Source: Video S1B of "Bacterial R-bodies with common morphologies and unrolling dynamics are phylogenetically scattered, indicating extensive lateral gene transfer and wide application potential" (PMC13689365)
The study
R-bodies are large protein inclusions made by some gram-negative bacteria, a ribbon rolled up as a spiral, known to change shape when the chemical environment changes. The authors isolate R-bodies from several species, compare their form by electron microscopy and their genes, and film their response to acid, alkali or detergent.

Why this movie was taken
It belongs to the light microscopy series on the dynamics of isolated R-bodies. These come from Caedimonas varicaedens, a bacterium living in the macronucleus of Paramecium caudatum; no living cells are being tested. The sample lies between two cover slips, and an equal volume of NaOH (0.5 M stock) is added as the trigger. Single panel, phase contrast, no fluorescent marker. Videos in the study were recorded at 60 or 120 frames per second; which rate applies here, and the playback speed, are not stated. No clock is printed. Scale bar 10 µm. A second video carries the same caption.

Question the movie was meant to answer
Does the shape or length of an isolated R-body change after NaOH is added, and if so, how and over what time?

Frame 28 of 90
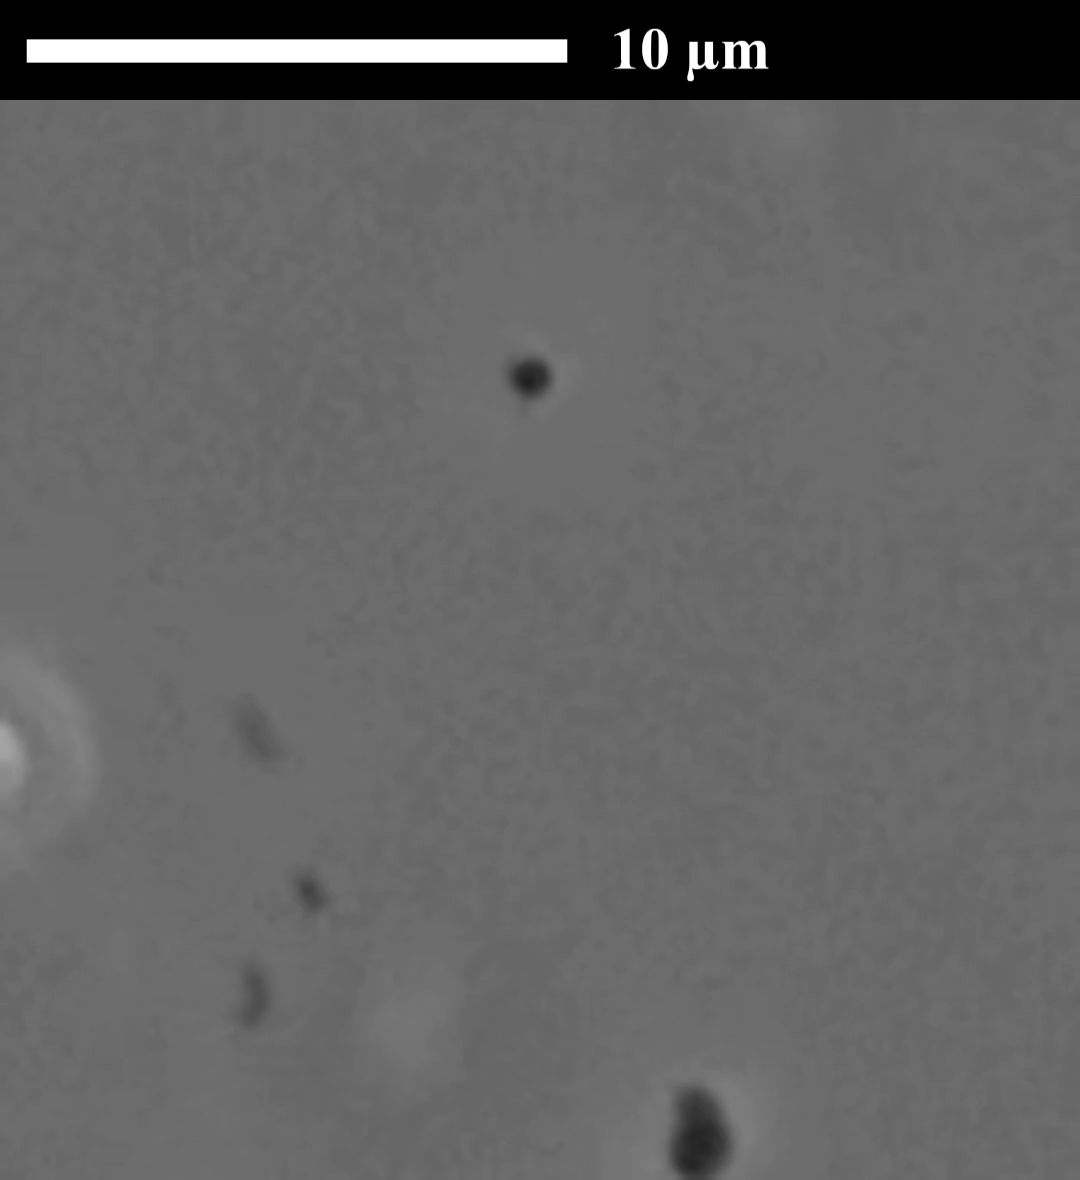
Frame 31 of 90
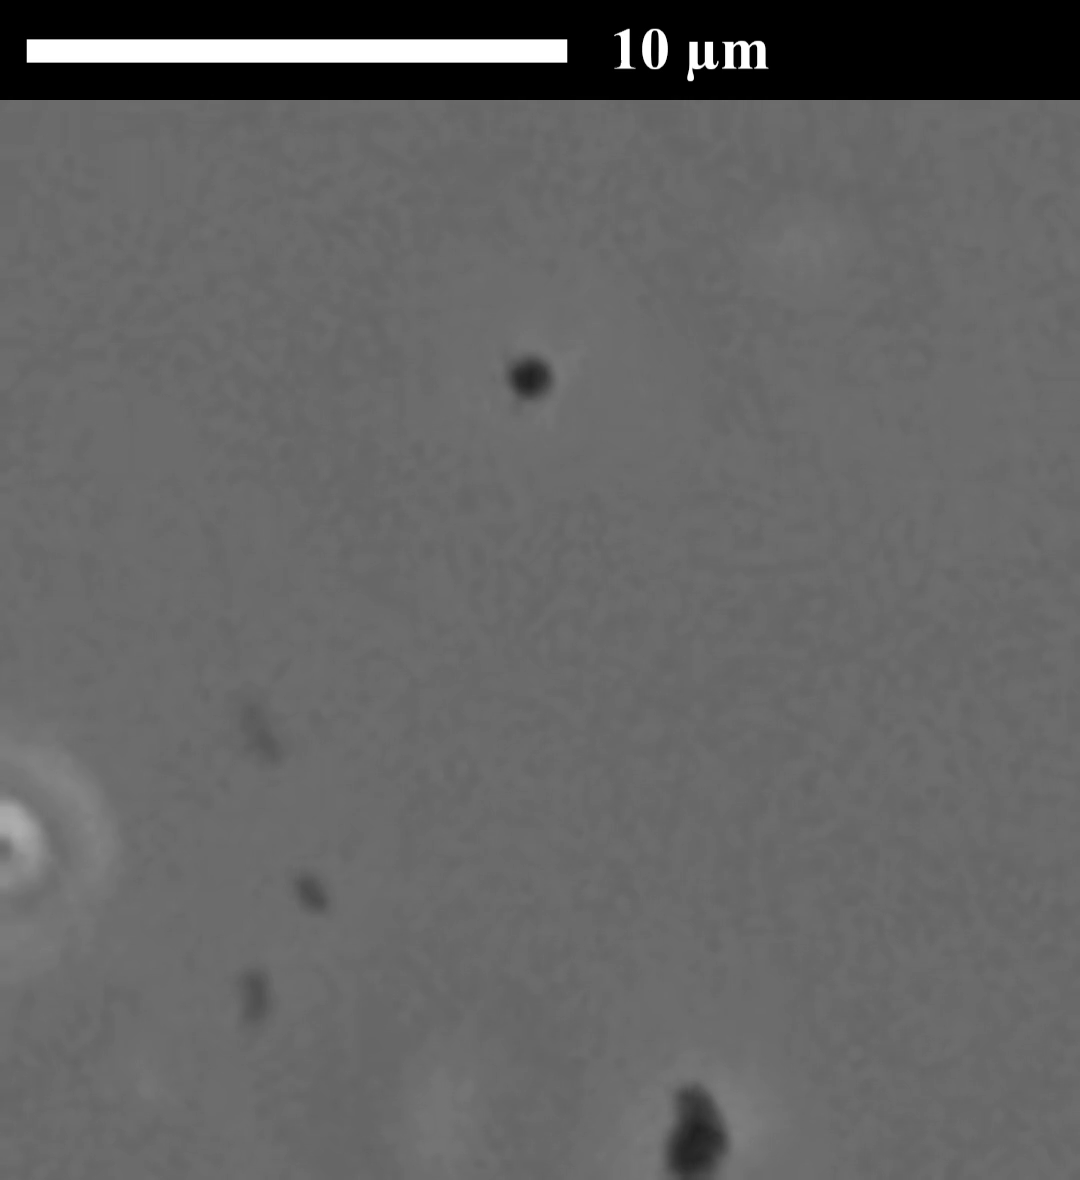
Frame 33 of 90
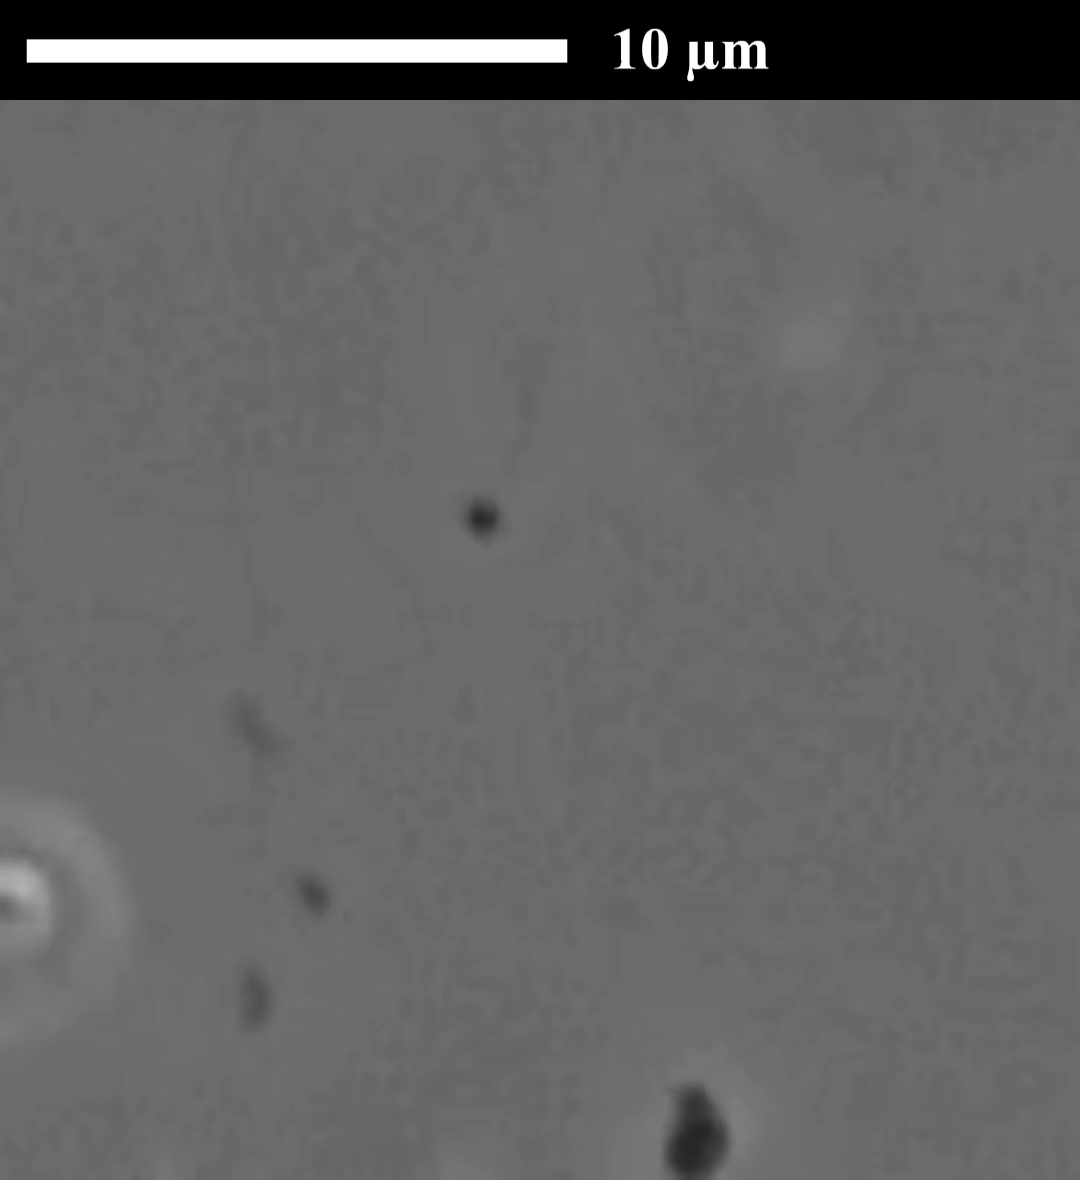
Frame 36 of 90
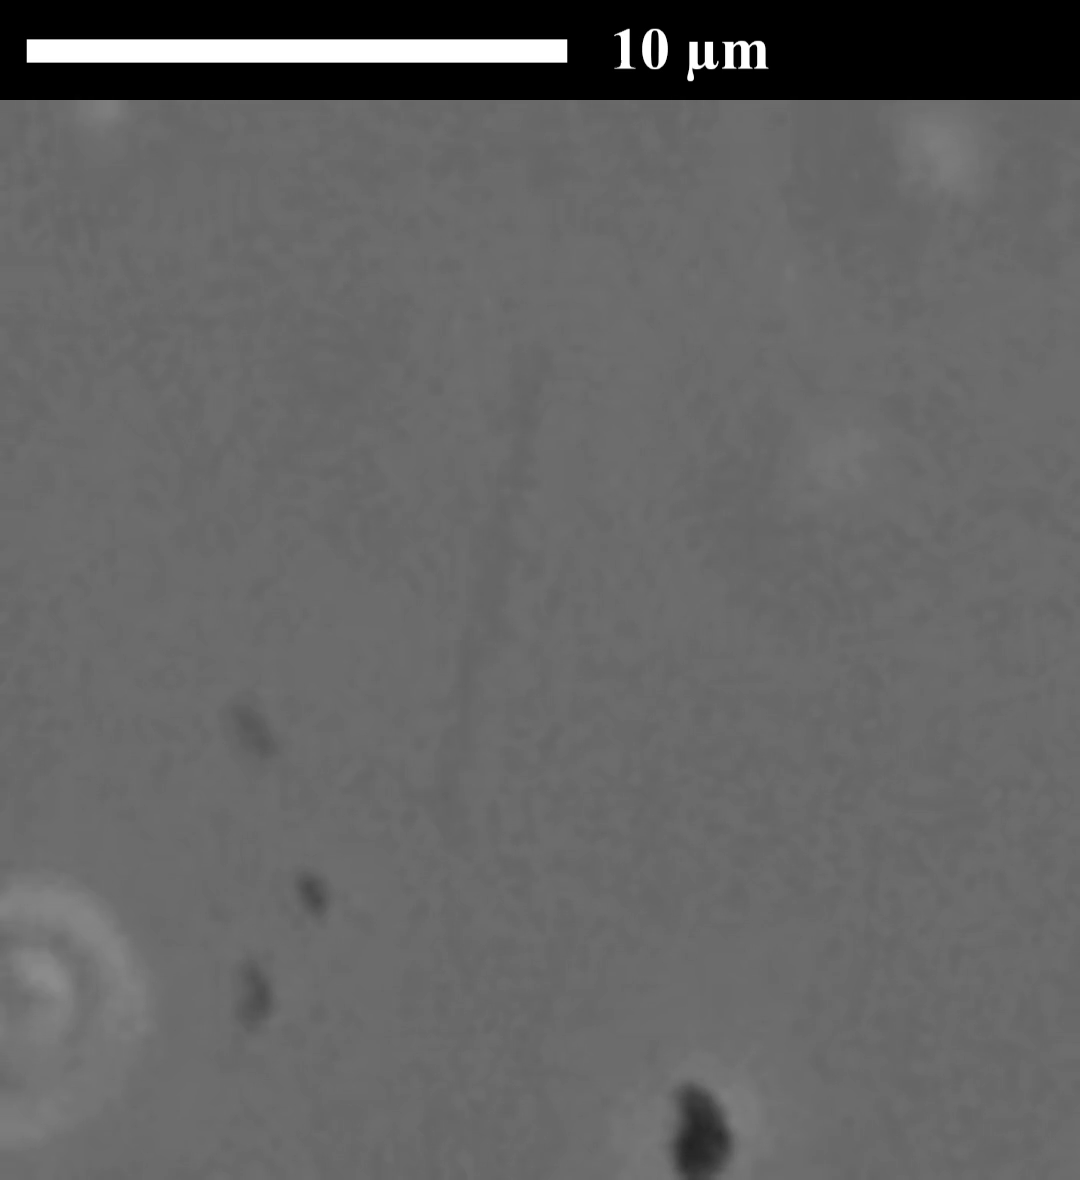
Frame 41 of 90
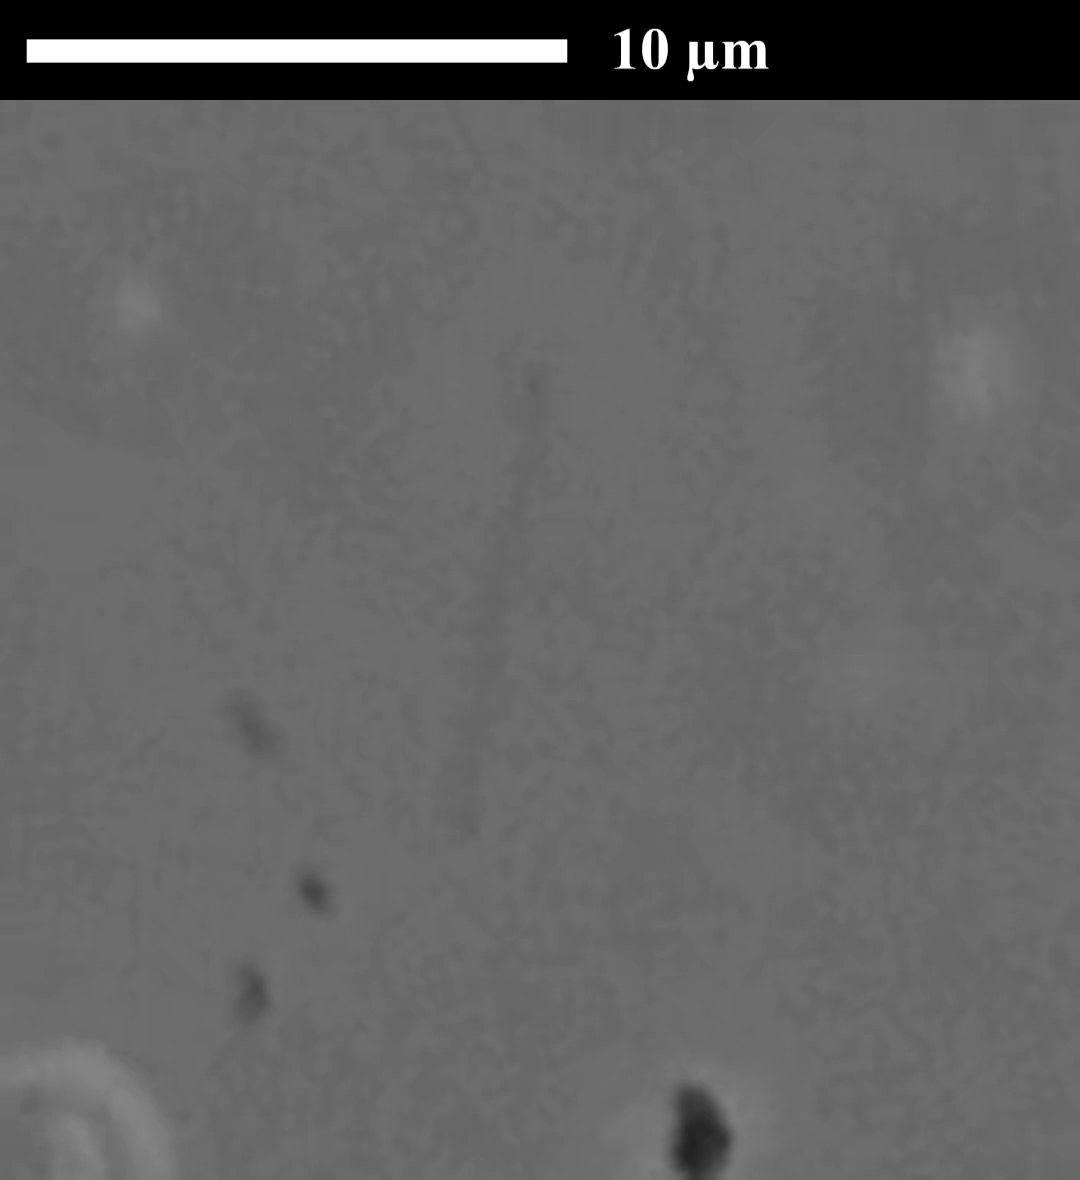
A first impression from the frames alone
The coil pays out like a tape: the dense remnant travels and shrinks while the other end stays at the coil site. Seen: the dense part leaves its resting place and lies about 2.8 µm away. It has shrunk from about 0.8 to 0.65 µm across, and a faint streak trails back to the old site. The final ribbon is about 9 µm, with its upstream end still at the coil site. Inference: if a spiral unwinds from its outer end, the remaining cross-section area should fall in proportion to the length paid out. The area ratio (0.65/0.8)^2 is about 0.66, so about a third has unrolled, and 2.8/9 is also about a third. A coil telescoping from its inside should at first keep its outer diameter. Established: R-bodies of different types are known to unroll from outside or from inside. The notes described the travelling remnant but not this size test or what it says about the route. Only one coil is measured, and its widths are close to the optical limit, so the match could be chance.

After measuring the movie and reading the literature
A shrinking coil remnant cannot show the route
As a rolled bacterial protein ribbon opens, its still-rolled part jumps away and looks smaller, but four other coils of the same species stayed nearly as wide, so the shrinkage does not show that the ribbon unwinds from its outer end.

R-bodies are protein ribbons rolled into a hollow coil. In this movie one coil opens after alkali is added. The first reader saw the dense part leave its place, shrink, and trail a faint streak, and argued that the loss of cross-section matched the length paid out, as for a tape unwinding from its outer end.

The event is real, in one coil and one usable frame. The coil is still until frame 31; in frame 33 a dense remnant lies 2.74 µm away, joined by a streak to the old site. Its half-maximum width falls from 0.64 µm (SD 0.012) to 0.52 µm, in four directions. Frames 32 and 34 each show two positions at once.

The size law does not repeat. Of five Cm. varicaedens coils measured, only this one has a median narrowing above 10%. The others, in S1A (acid) and S1C (alkali), changed by -4, -6, +5 and -7% while roughly half or more of the ribbon was out. A planted control shows that the measure could have seen the law: artificial remnants obeying it, placed in real frames, would read 0.36-0.56 µm in S1C at 85% paid out, against medians of 0.67 and 0.77 µm in the two coils furthest open. For the other two coils the control separates the cases only if the blur is not at its highest value.

The law also starts from a wrong picture. From the paper's dimensions the ribbon fills only 43% of the disc, so a coil unwound by a third should keep 86% of its area, not 66%. A blurred hollow coil would change width by about 0.02 µm by either route at that stage. The match is probably chance.

Several measurements go the other way. Frame 33 fits the solid-tape law at the lowest blur. Single S1C frames are narrow, down to 0.45 µm. The Ro. alexandrii coil in S1D narrows as its ribbon grows, r = -0.58, although the paper classes that species as inside-unrolling; if that is right, narrowing does not mark the outside route. The ribbon's own width sets a floor near 0.4-0.6 µm.

Seen: a travelling remnant, narrower in this coil and not clearly so in four others. Untested: the route. The source assigns this species to inside unrolling from electron microscopy, which I read about but could not view; an older review it cites suggested outside. I put inside unrolling at about 0.65. A part-open coil is an ordinary stage of the extension the paper measures; the added inference is not supported.

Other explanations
1. Unwinding from the outer end. For: this coil's remnant narrows 18-21% (1 of 5 Cm. varicaedens coils); trailing streak; Pond et al., as quoted in the source, suggested it for Type 7. Against: the size law fails in 4 of 4 other coils; lamella thickness forbids a solid coil unrolled to zero; the source classes the species as inside-unrolling. About 0.25.
2. Telescoping from inside with outer turns as remnant. For: Table 1 and EM text; near-constant width with falling contrast in 4 of 5 coils. Against: frame 33; predicted widening is within error. About 0.65.
3. Compression, time mixing, focus or tilt of the remnant as the cause of the narrowing in frame 33 (can be true with 1 or 2). For: neighbouring frames are mixed. Against: half-maximum width does not depend on contrast and fell in all four directions. About 0.4; not tested.
4. Detached coil drifting in the flow. Against: a streak joins it to the old site and the whole ribbon follows in frames 35-36. Below 0.03.

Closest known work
PMC13689365 (source, opened) is the nearest: same bodies and trigger; it measures length frame by frame and assigns the opposite route from electron microscopy. Left as new: only the remnant widths here, and they do not settle the route. Pond et al. 1989 (PMC372717, id from memory, not in the open collection; known only as quoted in the source): suggested outside unrolling for Type 7. PMC8322103 (opened, Pseudomonas aeruginosa R-bodies): no match for unroll or telescopic. PMC13430693 (opened, Reb phylogeny): general acid unrolling, no route test in the passages found.

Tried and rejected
Fixed-threshold diameter as a size measure: it falls with contrast alone. First S1D tracker stuck to the old site and a second to the ribbon; replaced by a corridor search, whose points from frame 324 no longer follow a remnant. A linear fit for frame blending gave no clear pattern. Ac. avenae (S1F), the paper's only outside-unroller and the ideal control, is too faint to measure; S1E opens within about one frame. Half-maximum areas in S1C were inflated by the attached ribbon and neighbours, so profiles across the ribbon were used. Ribbon ends in S1A and S1C were picked by eye, so the fractions paid out there are rough.

